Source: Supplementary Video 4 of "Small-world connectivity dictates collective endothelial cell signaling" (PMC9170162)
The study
The authors image calcium in single cells across large fields of endothelium, the single cell layer lining blood vessels, in intact mesenteric arteries from male Sprague-Dawley rats, opened and pinned flat. They use network analysis to ask how the cells communicate.

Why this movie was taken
It tests signalling from a locally activated group of cells. The endothelium was loaded with the calcium indicator Cal-520 (brighter when calcium rises) and with caged IP3 (5 µM), which releases IP3 when illuminated. A flash of about 1 ms was focused on one spot; the white circle marks the uncaging area. Left: raw fluorescence. Middle ("Activity"): F/F0, fluorescence relative to baseline, in false colour on dark blue. Right: activation time of cells after uncaging, colour scale from 0 s (yellow) to 8 s (dark blue-purple). Recordings were made at 10 Hz; the movie has no printed clock and its playback speed is not stated. The length of the scale bar is not given for this movie (50 µm in the related figure).

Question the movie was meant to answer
After local release of IP3, where and when does calcium change in the endothelium, and how does activation time relate to distance from the uncaging area?

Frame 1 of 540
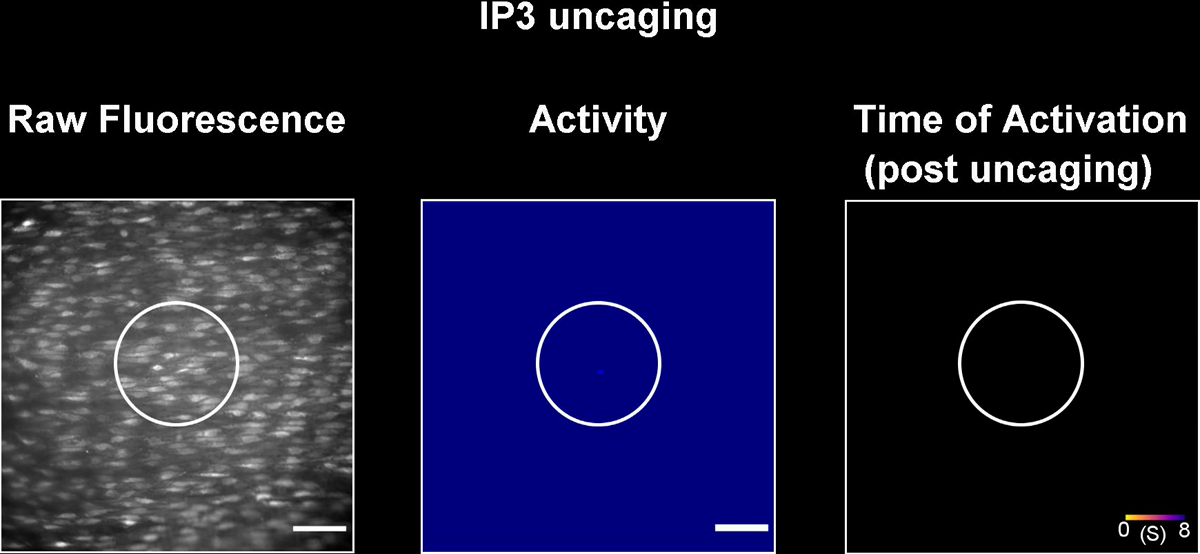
The endothelium is at rest, with calcium close to baseline and no visible response to uncaging. It is a single sheet of cells lining the artery, seen in the raw Cal-520 signal as many bright ovals sharing one long axis, presumably the direction of blood flow. Each oval is probably a cell's nucleus and thick central region, since the thin margins hold little dye.

In endothelium generally, agonists acting through phospholipase C raise IP3, which opens IP3 receptors on the endoplasmic reticulum. The released calcium promotes further opening of these receptors, then inhibits them, and pumps clear it. The rise drives nitric oxide production and hyperpolarization, which relax the underlying muscle. Gap junctions link neighbouring cells and can pass small molecules such as IP3 and calcium.

The flash will bypass surface receptors and supply IP3 directly to the dozens of cells inside the circle. Cells outside should get little or no uncaged IP3 directly, so any later rise there would suggest communication, although stray light and spontaneous activity must be considered.

For now, F/F0 is nearly uniform, and the activation map is empty. One faint spot inside the circle may be a small spontaneous calcium event, but noise could explain it equally well.

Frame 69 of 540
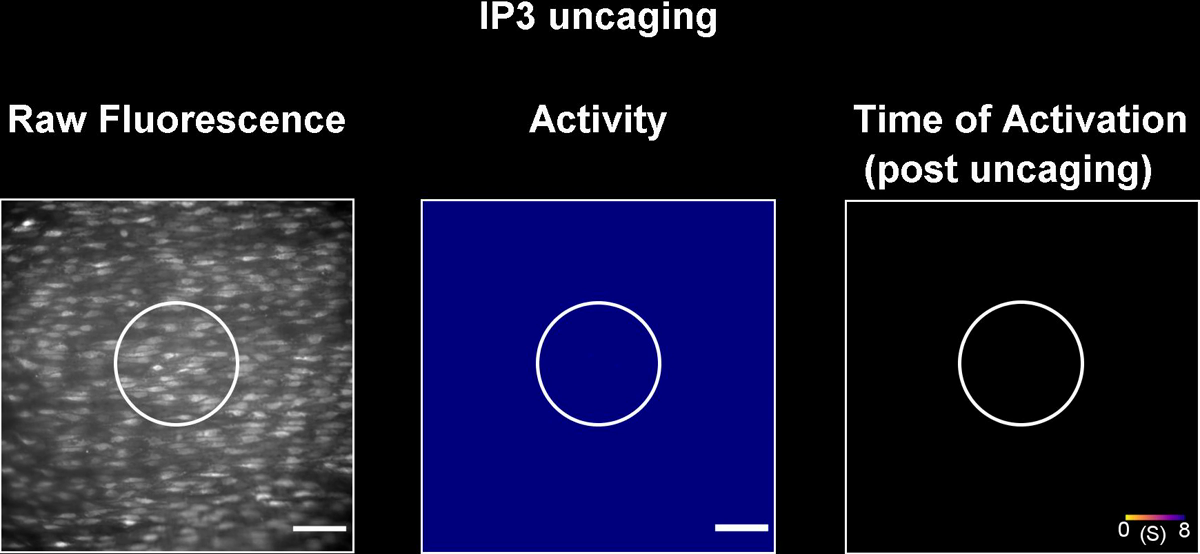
The endothelium stays at rest over this interval: no cell raises its calcium in a sustained way, inside or outside the circle, and the activation map is still empty, so the cells show no sign yet of having received IP3. F/F0 stays flat apart from tiny, faint flecks at different places, one of them well outside the circle. None lasts or spreads to a neighbour, so the spot inside the circle noted at the start was not the beginning of a response; these flecks could be brief, local releases through a few IP3 receptors or simply noise.

This quiet matters for what follows. With the caged IP3 still inert, release from the endoplasmic reticulum is probably low and matched by the pumps that clear calcium. The persistently brighter cells in the raw signal probably differ in dye content or thickness rather than activity, since F/F0 does not pick them out. A coordinated rise starting in the circle would therefore stand out clearly from spontaneous activity.

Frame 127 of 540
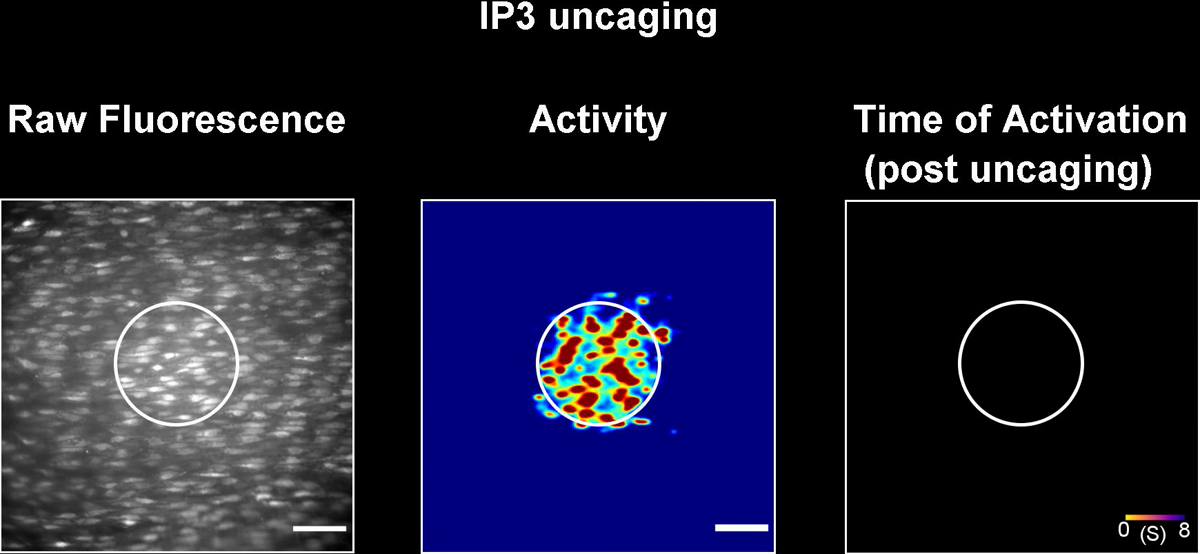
The flash has released IP3, and the endothelial cells in the circle have answered with a strong calcium rise, while nearly all the sheet beyond shows little response. Raw Cal-520 in the circle begins to climb about seven frames before the end of this interval and is already some 30% above rest; Activity follows a few frames later, going from flat to high across the circle. IP3 presumably opened receptors on the endoplasmic reticulum in many cells almost at once, amplified by calcium-induced release, with no need for surface receptors. The raw climb is nearly a straight ramp, so the recording is probably smoothed over time and true release may be more abrupt.

The response is uneven: discrete, cell-sized peaks stand among weaker areas. Cells probably differ in uncaged IP3, receptor sensitivity or stored calcium, although thin margins may also report less.

A few cells just outside the rim are active. They may extend into the circle, have caught scattered light, or be receiving the first signal from their neighbours. The activation map has not yet marked any cell, so it cannot yet separate these possibilities.

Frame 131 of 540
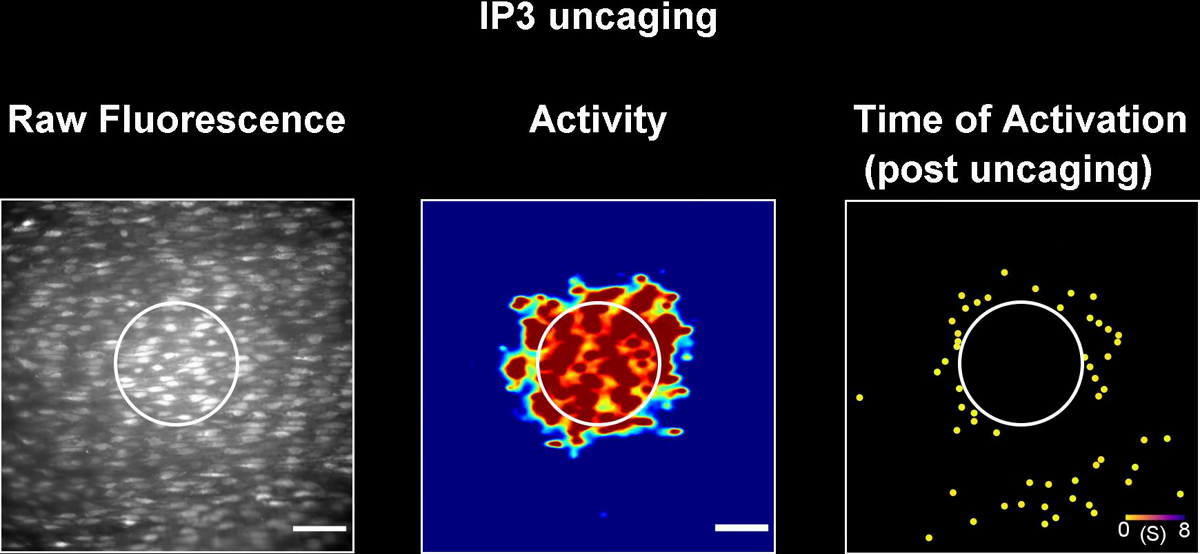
The calcium rise is now moving out of the circle into surrounding endothelial cells, while the directly stimulated cells keep climbing: their raw Cal-520 approaches 50% above rest. Inside, weaker areas between the Activity peaks fill in quickly and then hold near the top of the display range. Outside, cell-sized spots appear around the rim, strengthen and merge into an uneven fringe reaching about half a circle radius beyond it, advancing more slowly towards the end.

This ordered recruitment fits a relay in which each neighbour regenerates release from its own stores. In the same kind of artery, blocking phospholipase C or Gq/11 cut the spread of a caged-IP3 response while a gap-junction blocker did not, suggesting that neighbours make fresh IP3 rather than receive it (PMC12243451). Scattered light could mimic the order, since less IP3 would give a later response.

The activation map marks cells around the rim as early responders, but also scattered cells far away, mostly on one side. Activity there is flat, and raw Cal-520 gains only a few percent of haze shared with the surroundings. Out-of-focus light from the bright centre may have triggered these calls, though weak long-range activation remains possible. The map marks no cell inside the circle, so it reports spread rather than the direct response.

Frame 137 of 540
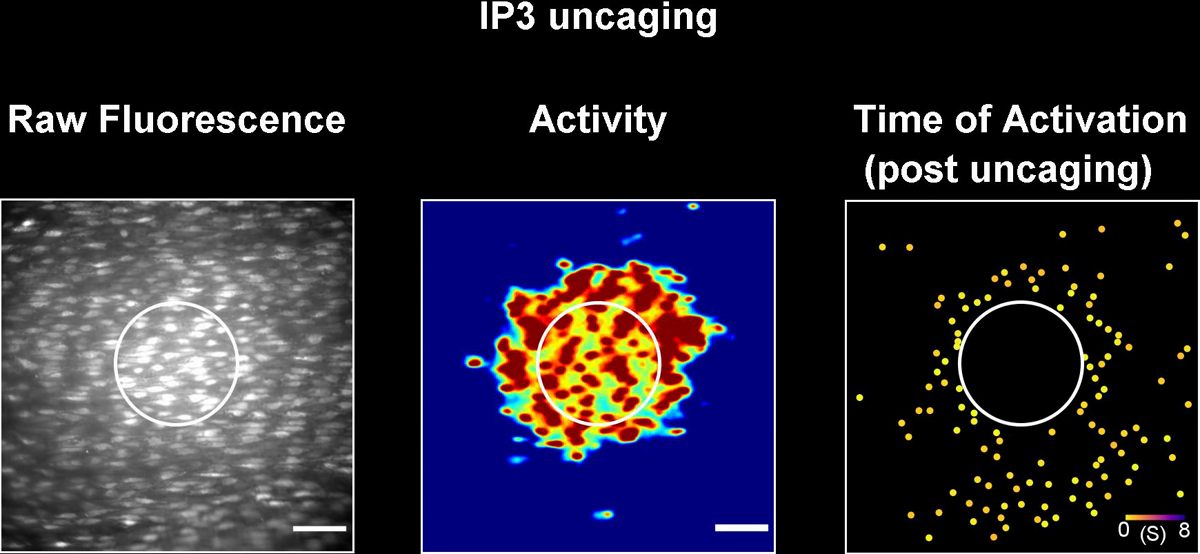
Calcium is still rising in the directly stimulated cells, though release is slowing, while neighbours outside the circle are being recruited. Raw Cal-520 in the circle climbs from nearly 50% to about 65% above rest, even as Activity there drops steadily between the peaks. Activity here therefore seems to follow recent gains in calcium more than its level; the same laboratory has made wavefront images by sequential subtraction (PMC9328419). Its fall marks the end of the fast phase of release, probably as IP3 receptors inactivate and IP3 is broken down, not clearance.

Activity in the surrounding cells stays high, and its edge moves from about 0.6 to 0.9 circle radii beyond the rim, so new release is becoming strongest in a ring. This later timing fits cell-to-cell relay with regeneration from each cell's stores.

A few cells separated from the ring brighten progressively. These look like real rises rather than noise, and may be spontaneous or weakly stimulated. The activation map adds slightly later times near the ring, but also many distant cells, mostly on one side. Their early times do not fit a simple outward front, and most show no matching Activity or local Cal-520 rise.

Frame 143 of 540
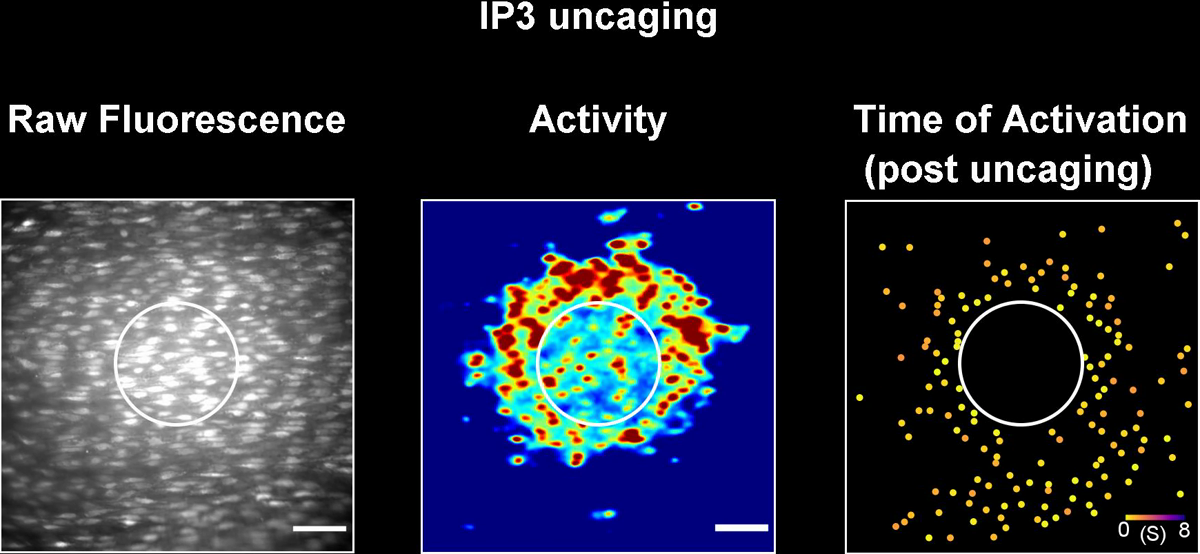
Calcium in the directly stimulated cells has just peaked, and new release has passed to the cells around them. Raw Cal-520 in the circle tops out at about 75% above rest just before the end of this interval and has lost almost nothing since, although Activity there sinks to low levels with small persisting peaks. Release in these cells no longer outpaces removal by pumps, but little calcium has yet been cleared. The cells just outside are still reaching their own peak; their Activity begins to fade as their rise slows, sooner on one side than on the other, and the ring breaks into separate cell-sized maxima. The order of these cycles follows the order of activation.

The outer edge keeps advancing at almost its earlier pace, from about 0.9 to a little over 1 circle radius beyond the rim, and the activation map adds somewhat later times around the ring's outer side, though also at distant sites. Continued spread argues for regenerated release in each new cell; simple dilution of IP3 from the centre should fade faster. Graded stray uncaging could still contribute, since weaker doses also give later responses.

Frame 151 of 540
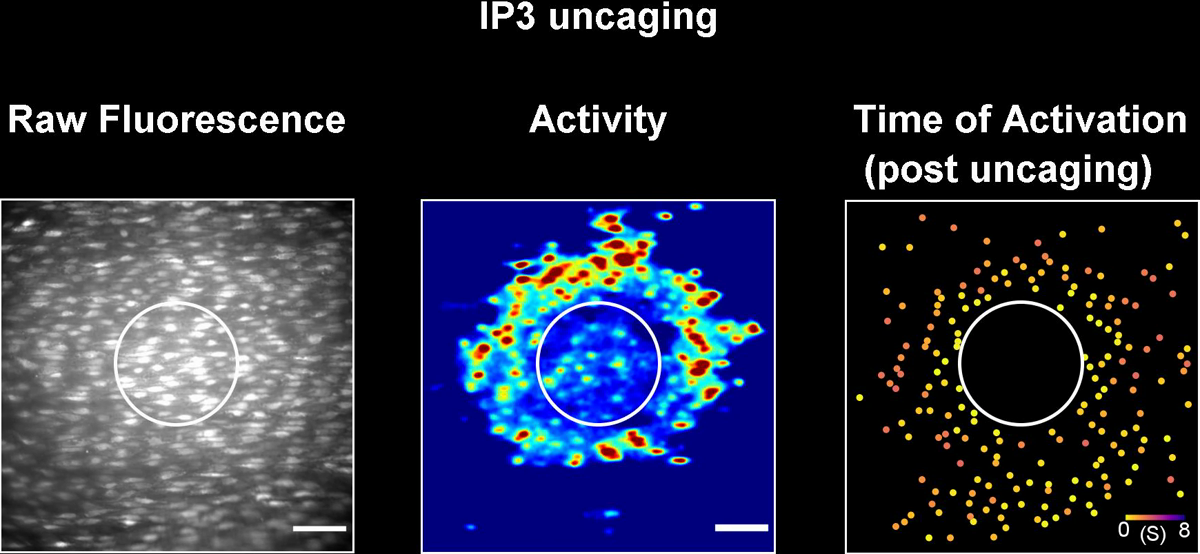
The front of newly rising calcium is now a hollow band of outer cells, while calcium behind it stays high and has only begun to fall. Activity inside the circle sinks close to its floor apart from small peaks, and the band's inner side dims next, parts of the rim dropping below the centre. Yet the directly stimulated cells still hold about 85% of their peak Cal-520 rise, and the cells just outside nearly 90% of theirs. Cells roughly half a radius beyond the rim are only now at their peak, so the turn from release to removal travels outward in the same order as activation. Each cell probably runs its own cycle of release, receptor inactivation and slow pumping.

At the outer edge, individual cells still switch on or strengthen, so the advance is slower and patchier. The activation map adds its latest times yet, mostly beyond the early ring, which supports a delay that grows with distance. Many show little Activity change, so these may be weak responses. This fits a fading relay between cells, but delayed responses to low stray doses remain possible.

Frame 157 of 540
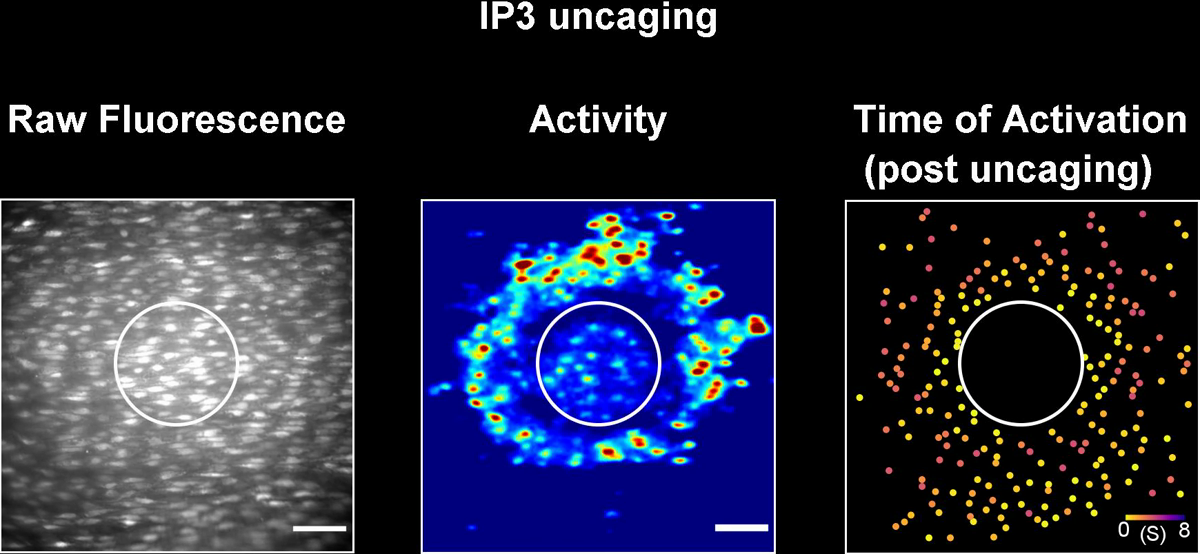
Removal now exceeds release in a widening zone around the circle, though its cells remain well above rest. The directly stimulated cells still hold about four fifths of their Cal-520 rise and the rim cells about three quarters, so the dark gap in Activity is a zone of falling calcium rather than resting cells. The band farther out thins into separate cell-sized peaks, many of them shrinking as those cells reach their own maxima. The small peaks among the directly stimulated cells barely fall, consistent with a slow tail of release where the dose was probably highest.

The outer edge is not yet silent: a cell at the tip of one lateral bulge strengthens, and a faint patch beyond the opposite side brightens gradually. These additions are few and local, as expected if the relayed signal reaches threshold only in well-coupled or sensitive cells. Isolated distant activity fades without recruiting neighbours.

The activation map adds later times at many outer cells, but also at several near the circle, among early responders. Delay therefore follows distance only loosely; differences in coupling or sensitivity, or late detection of cells, could explain the exceptions.

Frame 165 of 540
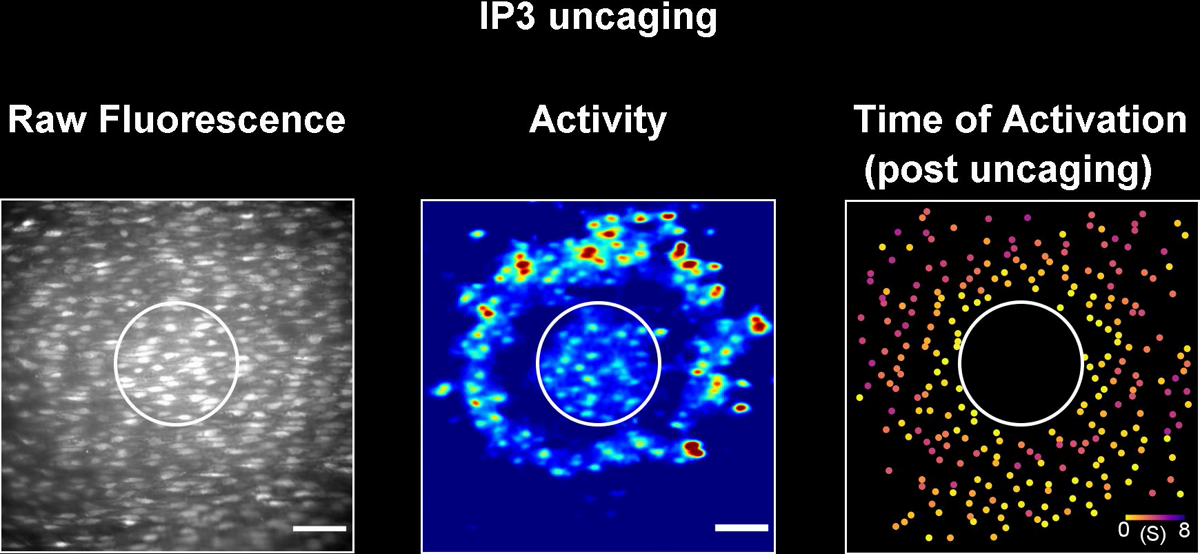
The fall of calcium in the directly stimulated cells is slowing, while activity farther out passes to single edge cells. Activity climbs gradually across the circle, in and between the cell-sized peaks, yet raw Cal-520 there keeps declining, at less than half its earlier rate, and stays at about three quarters of its peak rise. A weak renewed release partly offsetting removal would look like this; a true second rise is not seen. IP3 receptors recovering from inactivation or calcium entry triggered by store depletion could supply it. The flash's own IP3 is unlikely to last, since its half-time has been put at about 1 s (PMC12243451). The gap around the circle also holds about two thirds of its rise and is falling, although one cell at the rim brightens late.

Farther out, most of the band dims, yet a few edge cells switch on strongly within a few frames, one of them joined by an immediate neighbour. Such large, late responses beside cells past their maximum suggest regenerative release once a cell's threshold is crossed, rather than passive calcium spread. The activation map adds its latest times mainly at outer cells, strengthening the link between distance and delay, though early distant points remain exceptions.

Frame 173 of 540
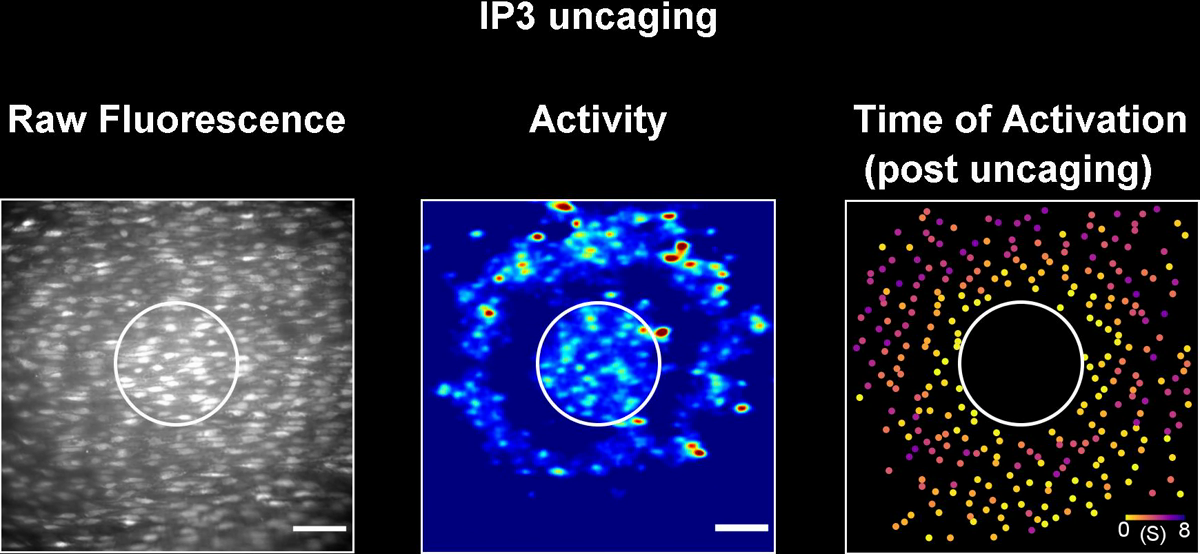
A few cells at the border of the uncaging area now release calcium again, while the directly stimulated cells continue their slow decline. The rim cell that had begun to brighten reaches high Activity within about three frames and stays high, and its raw Cal-520 has turned upward from a level still far above rest. A neighbour just inside follows more weakly, and another rim cell rises separately farther round. Because early activation was widespread around the rim, these are probably repeat releases as stores partly refill and IP3 receptors recover, perhaps with fresh IP3 made in the cells themselves. Most cells in the gap still hold about 60% of their first rise and are drifting down, so this is not yet a second wave. In the circle, Activity gains only slightly and no cell rises again in the raw signal.

In the band, calcium is falling in most cells, while the outermost ones are only now reaching their peak. Recruitment continues at isolated outer cells, notably a cluster at the edge of the imaged field that strengthens progressively. The activation map adds more late times at the periphery, again supporting delay with distance, although similar late points nearer the circle keep the relationship loose.

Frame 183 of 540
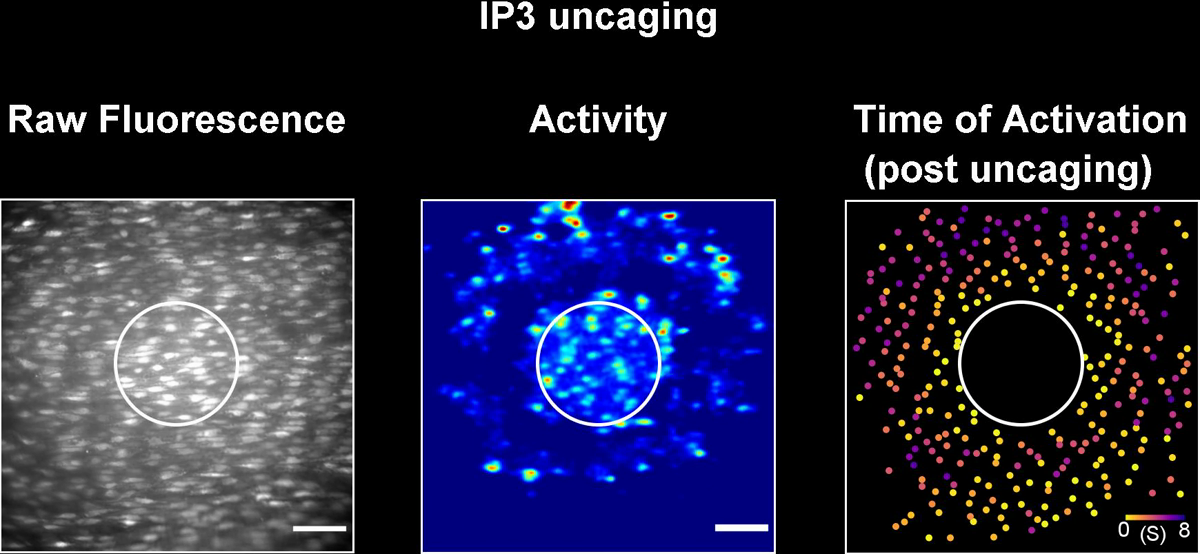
Endothelial cells around much of the circle's border are now starting a second calcium release, and the average fall of calcium there has almost stopped. About a quarter of the rim area is rising again in raw Cal-520, against none of the circle. Inside, Activity peaks strengthen mainly near the edge, but the directly stimulated cells keep losing calcium slowly and still hold about two thirds of their rise. Just outside, weak spots appear one after another on several sides, forming a patchy fringe about one cell deep. The rim cell that fired sharply is meanwhile past its fastest rise, so the fringe is not simply its calcium spreading. These neighbours were among the first to respond, so their IP3 receptors and stores have probably recovered enough to release again, whether driven by signals from the still-elevated centre or by IP3 of their own.

The original band keeps fading, most completely on its lateral sides. Late outer recruitment continues in single cells: two strengthen on the lower side, and one beyond the upper band switches on abruptly. The activation map adds only a few, mostly very late points, largely peripheral. It apparently keeps each cell's first activation, so it does not register this second release.

